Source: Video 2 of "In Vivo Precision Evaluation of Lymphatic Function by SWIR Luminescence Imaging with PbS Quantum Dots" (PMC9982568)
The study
The authors inject luminescent tracers into the skin of anaesthetised male Sprague-Dawley rats and image lymphatic vessels in the shortwave infrared (SWIR), in the tail and hind limb and in a tail lymphedema model. They compare PbS quantum dots with the clinical dye indocyanine green (ICG).

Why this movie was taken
According to the text, it is the ICG control in a normal tail; the file itself carries no tracer label, so this rests on the video number. The tracer (20 µl) was injected intradermally at the end of the tail; lymph drains from there toward the tail base. Excitation was at 808 nm, with emission above 1,250 nm recorded by an InGaAs camera. Single greyscale panel; brighter means more SWIR luminescence. The tail is seen from the side, where two of its four lymphatic vessels are expected in view. A ruler lies beside it. Frame interval is not stated; the matching figure covers 1 to 4 min after injection.

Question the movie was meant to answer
How does the injected tracer distribute along the tail over time, and can individual lymphatic vessels be distinguished?

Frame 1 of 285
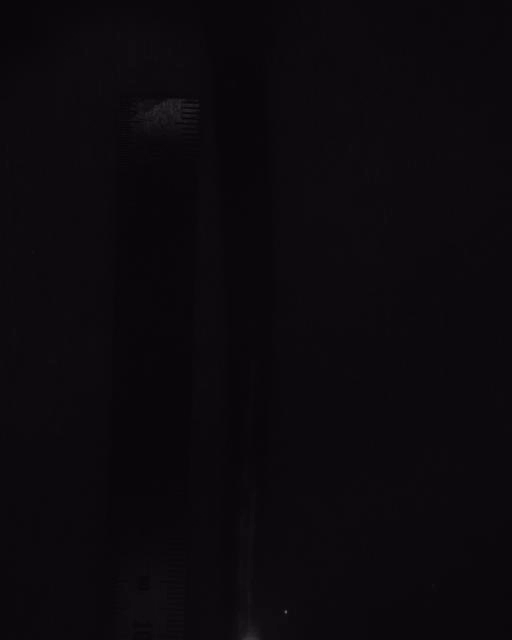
The rat tail drains its skin through blind-ended lymphatic capillaries in the dermis, whose overlapping endothelial cells part like flaps when interstitial fluid pressure rises. These capillaries feed long collecting vessels that run beside the tail veins toward the base. In collectors generally, smooth muscle contracts rhythmically and one-way valves keep lymph moving proximally. The tracer, presumably ICG, is a small dye that binds albumin in tissue fluid, so much of it should travel as a protein-sized cargo that lymphatics take up readily. A 20 µl depot also raises local pressure, which probably drives much of the early filling. The experiment asks how far and how fast the tracer moves, and whether the two collectors expected on this side can be told apart.

Uptake has already begun: luminescence is strongest at the distal end of the visible tail, near the injected tip, and a faint streak leads from it toward the base. The streak hints at two parallel strands distally, with one thinner strand reaching further, as if two collectors were filling unequally, but the signal is too weak to be sure. The proximal tail is still dark, so little detectable tracer has arrived there. A single frame cannot show whether the vessels are pumping.

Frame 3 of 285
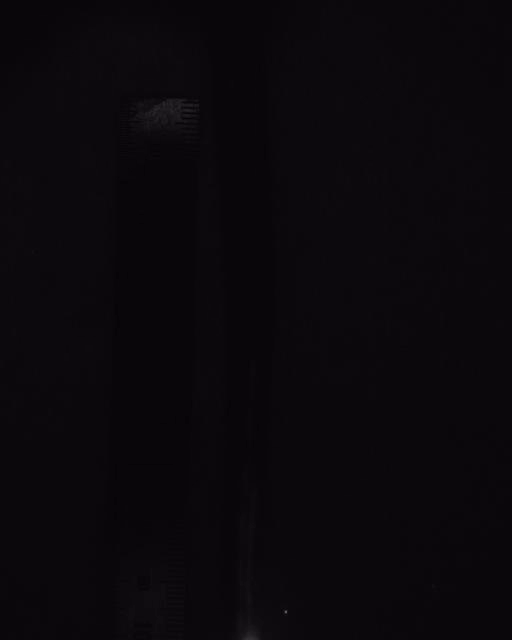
The collectors have not visibly carried tracer any further toward the tail base over these two frames. The faint luminescence ends at about the same level as before, the distal end near the depot is still brightest, and the proximal tail remains dark. Small differences along the streak are no larger than the noise at this signal level, so they cannot be read as a contraction or a moving bolus of lymph.

The two parallel strands in the distal tail reappear in the same place, with one again reaching further toward the base. That makes two unequally filled collectors somewhat more likely than a chance pattern, although a single vessel blurred by scattering in the skin, or tracer spread in the dermis around it, could still look similar. Because the frame interval is unknown, the lack of advance may only mean that little time has passed, and says nothing yet about whether the vessels are pumping.

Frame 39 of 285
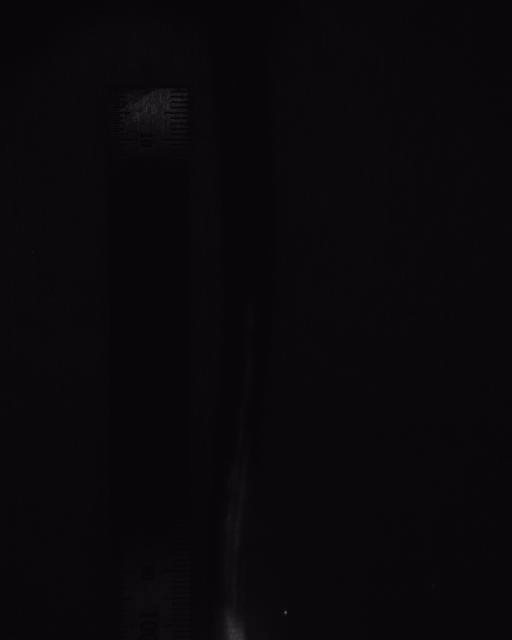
The collectors are now carrying more tracer, and carrying it further toward the tail base, while fingers touch the injected tip. A fingertip reaches the tip early in the interval, and two pads close over it later, nudging tail and ruler. Across the first touch the distal band more than doubles in brightness, although the tail bends and perhaps rolls at the same moment. The thin leading strand gains about 1 cm, if the ruler reads in millimetres. Part of that gain comes between the touches and part after the second, while the tail lies still, so movement of the tail cannot explain it.

Uptake at the tip probably feeds this column, pushed by the depot's own pressure, by squeezing, and perhaps by collector contraction. No separate bolus travels along the strand, so pumping remains unshown. The visible end marks where dye becomes detectable, and the true front may lie further on.

Distally, two closely spaced strands persist through the handling, strengthening the case for two collectors, but their edges still merge. Only one can be followed into the mid-tail, consistent with unequal filling or with the other vessel lying deeper.

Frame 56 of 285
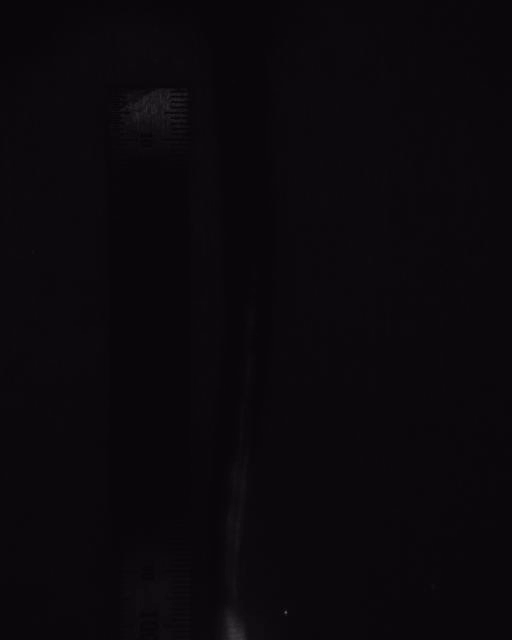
The leading collector carries dilute tracer a little further toward the tail base while the tail lies still. The brighter part of the strand ends in the mid-tail at about its old level, but a very faint thread now appears beyond it, in line with the vessel. It becomes detectable early in the interval and then persists frame after frame, adding about 6 mm. The proximal tail beyond it remains dark.

The gain comes in the first part of the interval; afterwards strand and thread barely change. This slowing, some time after the fingers left the tip, fits a push from the depot that fades, or dye moving on in lymph too dilute to detect. The column does not fall back toward the tip either, which fits competent valves, although it does not test them. Brightness along the strand otherwise changes only within the flicker between frames, so no contraction can be identified.

The two distal strands keep their positions but still merge at their edges, so this dye suggests two collectors without separating them cleanly.

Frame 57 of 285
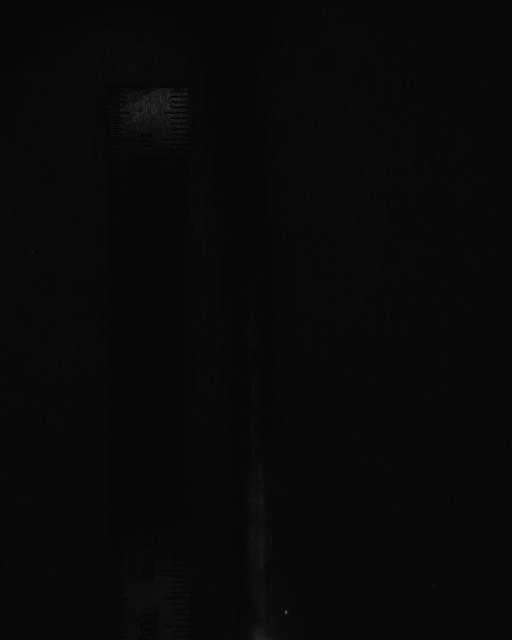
The collectors probably did not transport tracer detectably in this single-frame step; the tail itself moved. Its distal part swung sideways and slid slightly toward the tip while the ruler stayed put, and the whole luminescent column went with it. The wide distal section, the thin leading strand and the faint patch near its end all shift together, so the slightly lower limit of signal is not backflow. The dimmer depot end fits the same slide, which takes part of it out of view.

That the signal follows the tail confirms the tracer lies in its tissue. The two distal strands also survive the new pose, which favours paired collectors, though they still blur together. The leading strand now looks interrupted before its terminal patch. A slight roll of the tail, pressure on the vessel or noise could do that, so it cannot be called a contraction. Whether a twitch or handling moved the tail is unclear; either could squeeze lymph along, but no such surge shows yet.

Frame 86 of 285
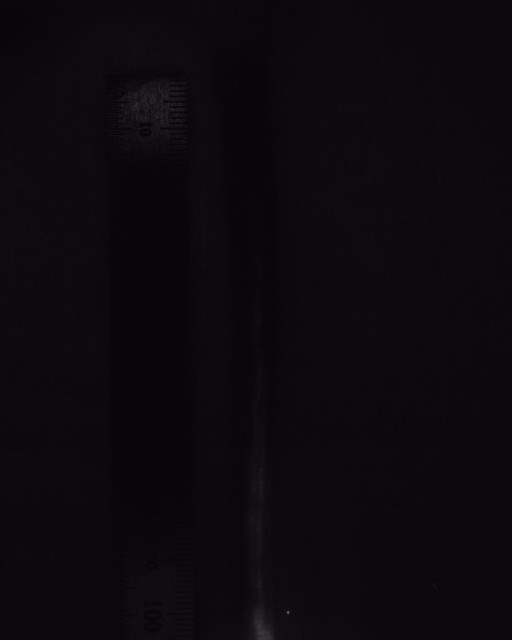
The collectors hold their column with little advance for most of this interval, and then the tip is pinched. The tail first slides back toward its base by about 2 to 3 mm while the ruler hardly moves, which explains why the strand and its faint thread become visible higher. Once the tail rests, the strand's limit stays put and only the distal and middle parts brighten slightly.

The gap before the strand's terminal patch fills a little but stays at the same place along the tail. It is therefore probably a real feature, such as a deeper or poorly filled stretch of vessel, and neither noise nor a contraction.

Near the end two fingertips close on the injected tip and then withdraw. Handling of this kind could squeeze tissue fluid and dye into the lymphatics. The strand looks somewhat stronger just afterwards, but a slightly changed pose and stray light make that uncertain, and no separate bolus runs along it. The depot end is bright again when uncovered. Distally, the paired strands persist but still merge.

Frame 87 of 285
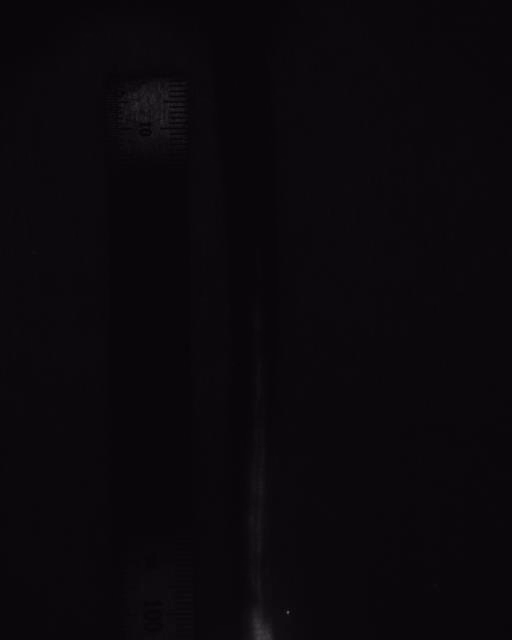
The collectors show no clear transport of tracer in this single-frame step. The haze around the tail clears as the fingers have left, so the terminal patch and the faint thread beyond it stand out a little more. The leading strand still fades out at the same place and the ruler holds still, so this is better visibility and cannot be called an advance.

The thread has now lasted through two changes of pose, always in line with the vessel. It is therefore probably dilute dye ahead of the obvious column.

No stretch of vessel empties while the next one brightens, so no contraction wave or travelling bolus is shown. One frame would in any case be too little to judge pumping. Distally, the paired strands keep their places and still merge, and the depot end remains the brightest source.

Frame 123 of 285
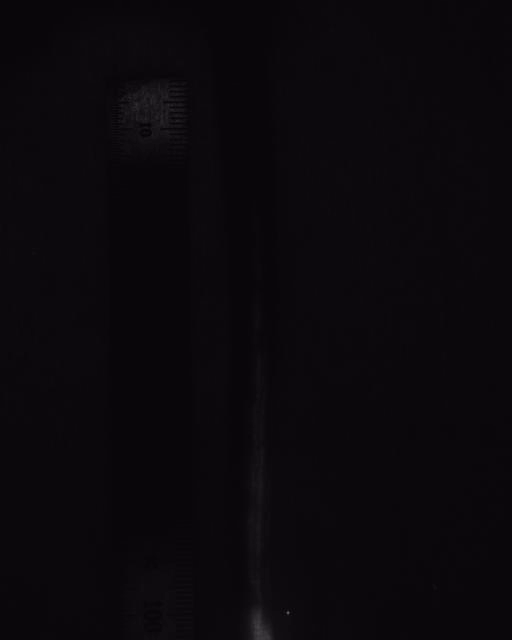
The leading collector carries dilute tracer further toward the tail base, in small gains that follow touches on the tip. The faint thread beyond the terminal patch strengthens and can be followed several millimetres further, while the tail keeps almost the same position. The most proximal stretch it reaches showed no signal at the start of the interval, so this is more than flicker. The rest of the proximal tail remains dark.

Fingers come to the injected tip twice, once for a few frames and once for a single frame. Thread and strand rise soon after the earlier pinch and again after the last of these touches, with little change between. That suggests squeezing near the depot helps move lymph, though a few touches cannot prove it and collector contraction could contribute.

No bright segment travels along the mid-tail strand and no stretch empties. The depot end is bright each time it is uncovered. Distally, the paired strands blend further into one band; scattering or tracer in the surrounding dermis could hide the gap between two collectors.

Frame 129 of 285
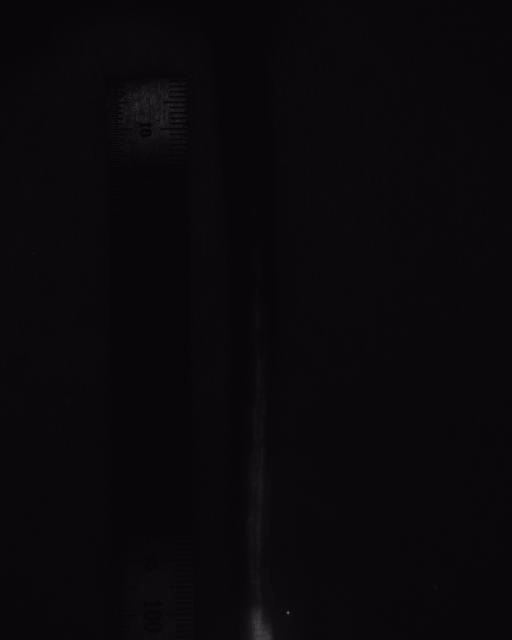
The collectors carry no measurable extra tracer toward the tail base over these six frames. The leading strand fades out in the mid-tail at the same level, the dilute thread beyond it remains in line with the vessel without strengthening or lengthening, and ruler and tail hold nearly still. Persistence of the thread supports real dye in the vessel over noise, but gives no sign that it is moving.

The strand looks marginally dimmer in places, within the flicker between frames, so it is neither washout nor a contraction. A column that stays filled without advancing fits slow inflow from a still-bright depot, or lymph moving through at nearly constant dye content, which this tracer would not reveal.

Distally, a fine line along one edge of the band is a little easier to pick out, so the blending noted last time probably reflects weak contrast and scattering rather than dye spreading between two collectors.

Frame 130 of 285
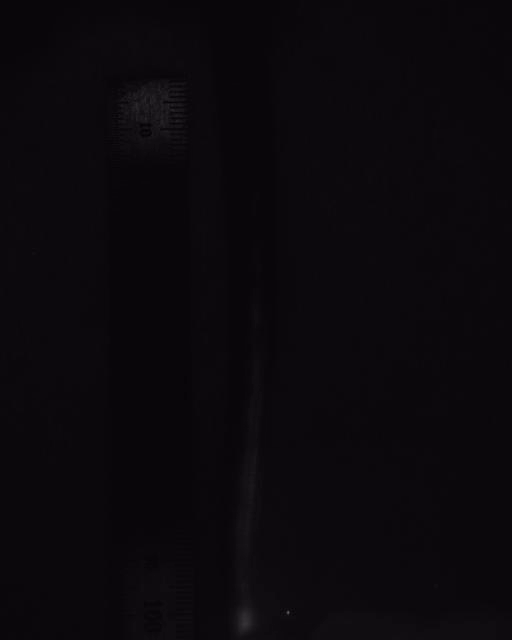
The collectors show no clear transport in this single-frame step. The tail has bent, its distal part swinging toward the ruler while the mid-tail hardly moves and the ruler stays put. The luminescent column bends with it, again as tracer held in tail tissue should. A rounded, finger-like edge enters beside the tip, like the fingertips that touched it before, so this is handling and not a twitch.

The dilute thread beyond the terminal patch is harder to see and the distal band dimmer. Blur from the moving tail, or a slight roll changing vessel depth, probably explains both, so neither backflow nor washout is shown. The paired strands merge into one smooth band for the same reason. The depot end now looks smaller and rounder, perhaps partly covered, which need not mean dye has left it. Bending or squeezing near the depot could push lymph proximally, but no surge is visible yet; only later frames can test that.

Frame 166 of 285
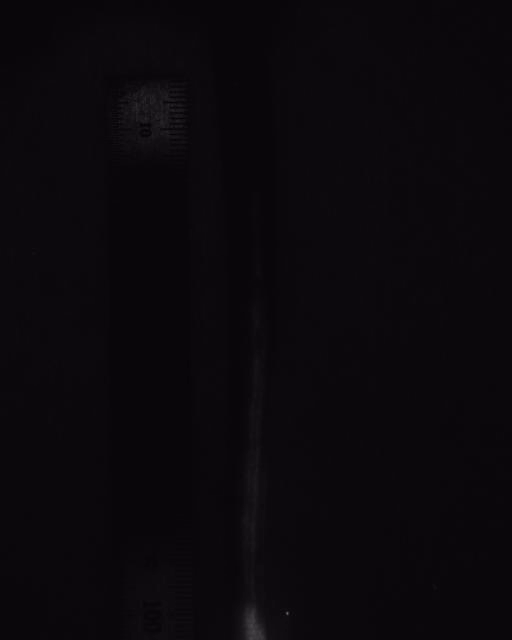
The leading collector carries dilute tracer further toward the tail base after the tip is pinched again. Two fingertips cover the tip at the start and return twice a little later, bending the tail each time; the depot is hidden under them and bright again once they lift, so it was covered and not emptied.

Within a few frames of the last release, while the tail lies still, the dilute stretch beyond the terminal patch brightens clearly. The thread there becomes two to three times stronger than before the handling and reaches well into the proximal half, close to 1 cm further. It then stays level to the end of the interval. The pose matches the earlier one closely, so recovery from blur explains little of the gain, although a small roll cannot be excluded.

A prompt rise followed by a plateau fits squeezing of depot and distal vessels, with valves perhaps keeping the lymph forward. It is not a contraction wave: no bright segment travels along the strand and no stretch empties.

With the tail still, two fine distal strands reappear inside the band, supporting paired collectors whose edges scattering blurs.

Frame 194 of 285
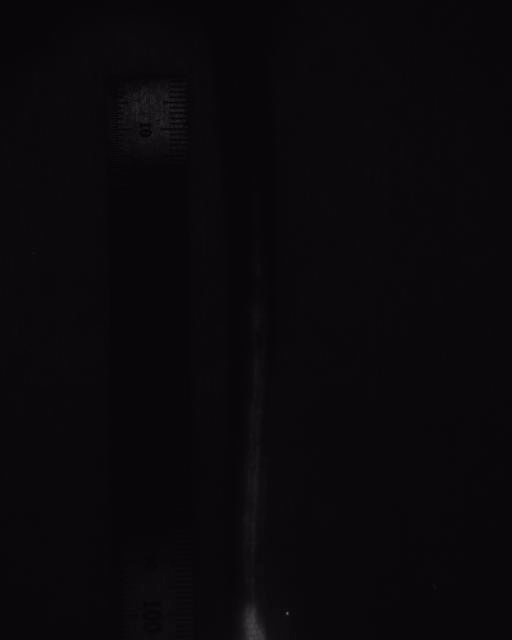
The collectors carry no measurable extra tracer toward the tail base while the tail lies still. The dilute thread still fades out in the proximal half at about the level it had reached after the handling. The patch partway along the leading strand looks slightly more distinct, but this is within the flicker between frames, and no bright segment moves along the vessel.

That the thread holds its length in an undisturbed tail supports real dye in the vessel, and its failure to fall back again fits competent valves without testing them. The pause also makes it a little more plausible that handling helped the previous advance. Slow flow at nearly constant dye content would look the same, though, so neither stalled lymph nor absent pumping follows.

The depot end remains brightest and shows no clear loss, so dye is probably still available for uptake. Distally, the fine paired strands keep their places but still merge, even without motion blur, which points to scattering and weak contrast as the limit.

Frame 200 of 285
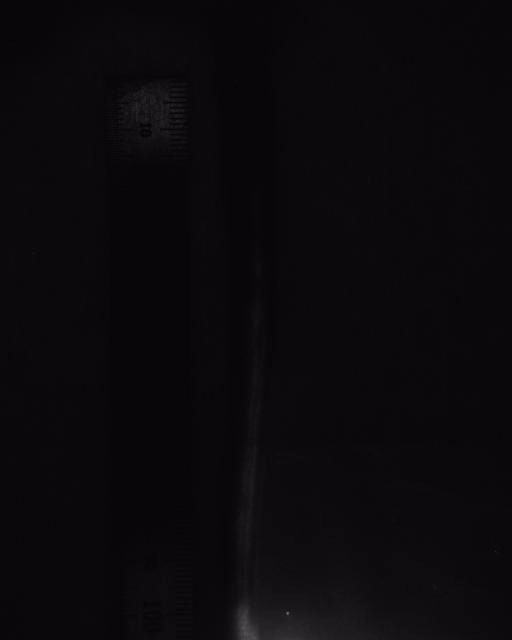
The tip is handled again, with no clear surge of tracer in the collectors so far. A dark, rounded object, probably a gloved finger, comes up beside the tip as an intense glow appears there, then fades as the object withdraws. The tip was probably lifted or turned, exposing a depot normally mostly out of view and lighting the surface beside it. That suggests much dye still awaits uptake. Leaked tracer on skin or glove could contribute, but a glow fading this fast, with only a diffuse remnant left, is neither lymphatic transport nor depot clearance.

The dilute thread still ends at about its previous level, and no bolus passes along the leading strand. The strand looks slightly stronger around its patch, which could be lymph pressed along from the tip, but the changed pose and stray light from the glow could do the same. The distal tail now lies slightly nearer the ruler, and its paired strands look a little more distinct, probably from the changed pose rather than new filling.

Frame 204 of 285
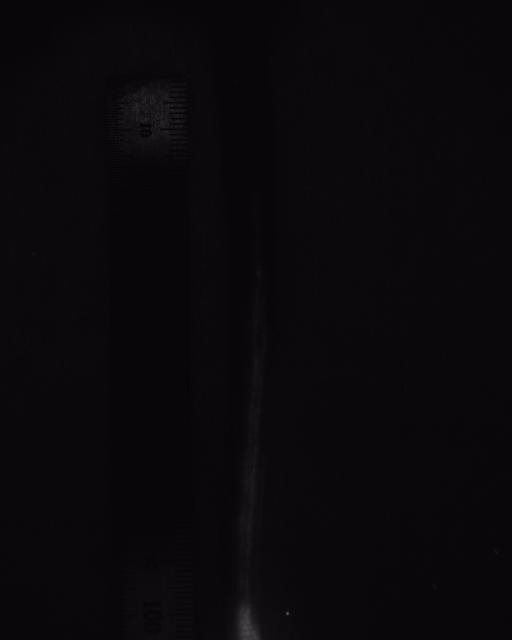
The tip is handled again, and the collectors still show no travelling surge of tracer. The dark, rounded object returns as an intense glow opens beside the tip; the glow then weakens while the object is still there, and both are gone by the end. Even the diffuse remnant left last time has disappeared, so it was probably stray light from the exposed depot rather than leaked dye on the surface. Leaked dye on a withdrawn glove remains possible. The depot end looks much as it did before, so this episode shows no loss of stored dye.

The distal tail swings slightly toward the ruler and back, and the tracer column moves with it. The dilute thread ends at about its previous level, but the stretch just beyond the leading strand's patch is now roughly a fifth brighter and the mid-tail more even. That could be a small shift of lymph under pressure; a slight roll in the same movement could also produce it. No bolus travels along the strand, so pressing the tip, if that is what happened, has at most nudged the lymph forward.

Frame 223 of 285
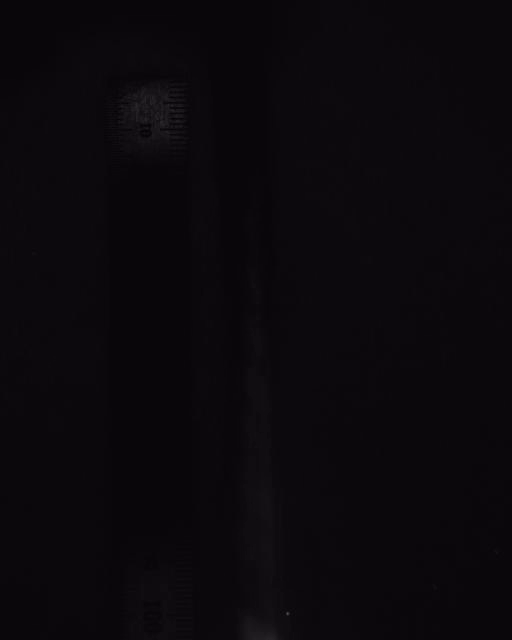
The collectors keep their tracer column and may carry a little more dilute dye toward the base, then the tail moves and the signal spreads and dims. Early on the middle of the tail shifts toward the ruler and slides 1 to 2 mm toward its tip. The faint proximal thread brightens at that step and its end stays at about the same level, so it reaches slightly further along the tail itself. The slide alone would have lowered it, so a small advance after the tip handling is possible, though a roll bringing the vessel nearer the surface would look the same. For the rest of the interval the column changes little and no bolus travels along it.

At the end, the narrow column abruptly becomes a broad, faint band, displaced away from the ruler distally, while the ruler stays sharp. Motion blur from a sideways swing best explains this, since the depot end smears too. Dye leaking from the collectors into the dermis is unlikely to widen such a long stretch so suddenly, and the dimming is not evidence of washout. Another handling is probable, but nothing touching the tail is visible. The paired strands cannot be separated in this pose; a still tail should show whether they return.

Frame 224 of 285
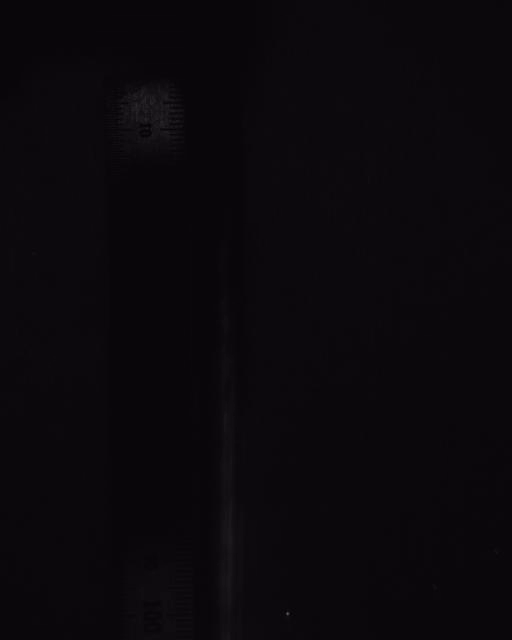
The collectors still hold their tracer. The broad, faint band collapses in one frame back into a narrow, brighter column, now lying closer to the ruler, which itself stays put. Dye that had leaked into the dermis could not gather back into vessels this fast, so the spreading was motion blur, perhaps with some roll, as suspected. The proximal tail is displaced too, unlike in the earlier bends of the distal part, so the whole tail has probably been repositioned by hand, though no hand is visible.

Fine parallel lines reappear in the distal band, so the paired strands survive this pose as well. They remain too close and too faint to count as cleanly resolved vessels.

The bright depot end has left the view, most likely because the tail slid or its tip turned; a depot cannot drain in one frame. The leading strand still fades into the proximal half, with no bolus along it, and the new pose makes any small change in its reach unreliable.

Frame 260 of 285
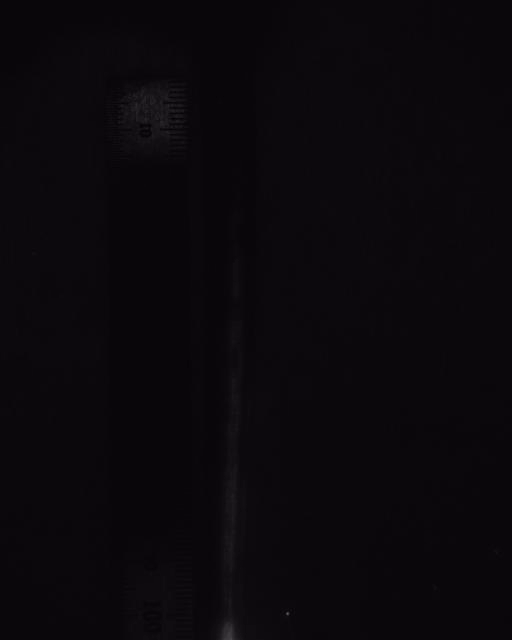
The collectors keep their tracer column and show no clear new transport once the tail settles. Early in the interval the tail shifts back away from the ruler and the bright depot end returns to view, confirming that it had only been hidden, by a slide or turn of the tip, and had not drained. The leading strand becomes visible further into the proximal half at that same early step, so the change of pose probably explains most of the gain. Afterwards its limit barely moves, and the handling is again followed by no visible surge.

The proximal part of the strand now looks patchy, with faint filled stretches separated by dimmer gaps. The clearest gap stays in place while the tail lies still, so it is not a travelling bolus or contraction wave. Unequally filled segments between valves could look like this, but so could changes in vessel depth or overlying skin, and the signal is close to noise. Distally, the paired strands merge largely into one band, so this pose separates the vessels less well.

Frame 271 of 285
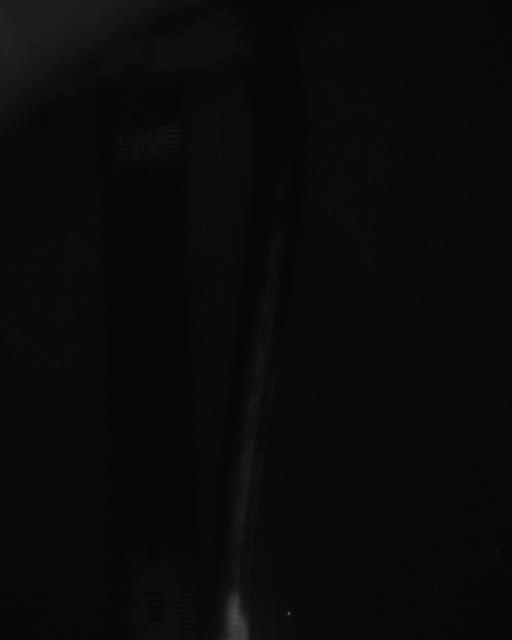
The collectors show no new transport while the tail lies still for most of this interval; then the tail is pulled and bent, carrying its tracer column with it. The clearest gap in the proximal strand stays put until the move, again arguing against a travelling bolus or contraction wave. At the end a broad, pale shape, probably a hand, appears beside the tail base, and the proximal tail swings away from the ruler. Earlier handling was mostly near the tip, so this one acts from the other end.

More of the depot comes into view as the tail slides toward its base, further than the ruler shifts. The strand's limit moves proximally by a similar amount, so its apparent gain is mostly displacement. Its mid-tail stretch looks brighter and less patchy, which favours pose or vessel depth over fixed unequal filling, though lymph squeezed along by bending is possible. A fainter line beside the main strand distally still suggests a second collector, not cleanly separated.

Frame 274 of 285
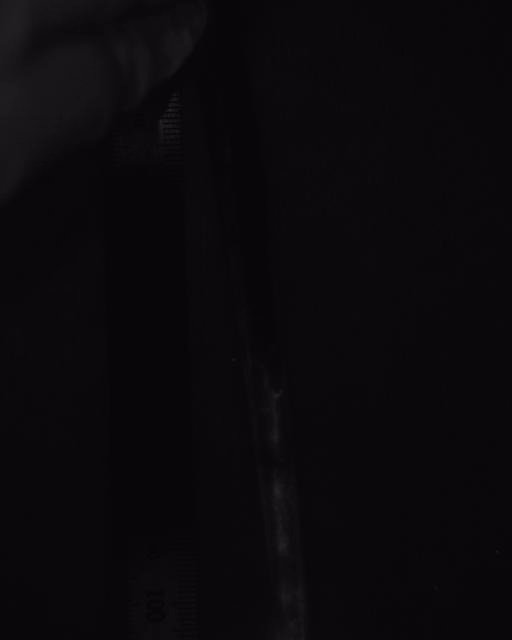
The collectors are being shown from another side, and separately filled vessels can now be told apart better than before. A hand with finger-like folds moves at the tail base as the tail swings its distal end away from the ruler, probably rolling. First a thin strand and a beaded one lie side by side, about 3 mm apart, with a dark gap between them. Then the beaded one dominates while the thin one fades to a faint line along the ruler-facing side, and another faint line appears along the opposite edge, perhaps a third vessel. Such a rapid exchange fits rotation, not new filling or drainage, and the depot has only left view.

The beaded vessel ends in mid-tail at a small fork. A faint oblique line runs from its end toward the thin strand, perhaps a tributary or a link. Its bright stretches and dark gaps could be valve-bounded segments, but skin or depth could produce them too, and contraction cannot be judged while the tail moves. Viewing angle, as well as unequal filling, may therefore have made the second collector look weak earlier.

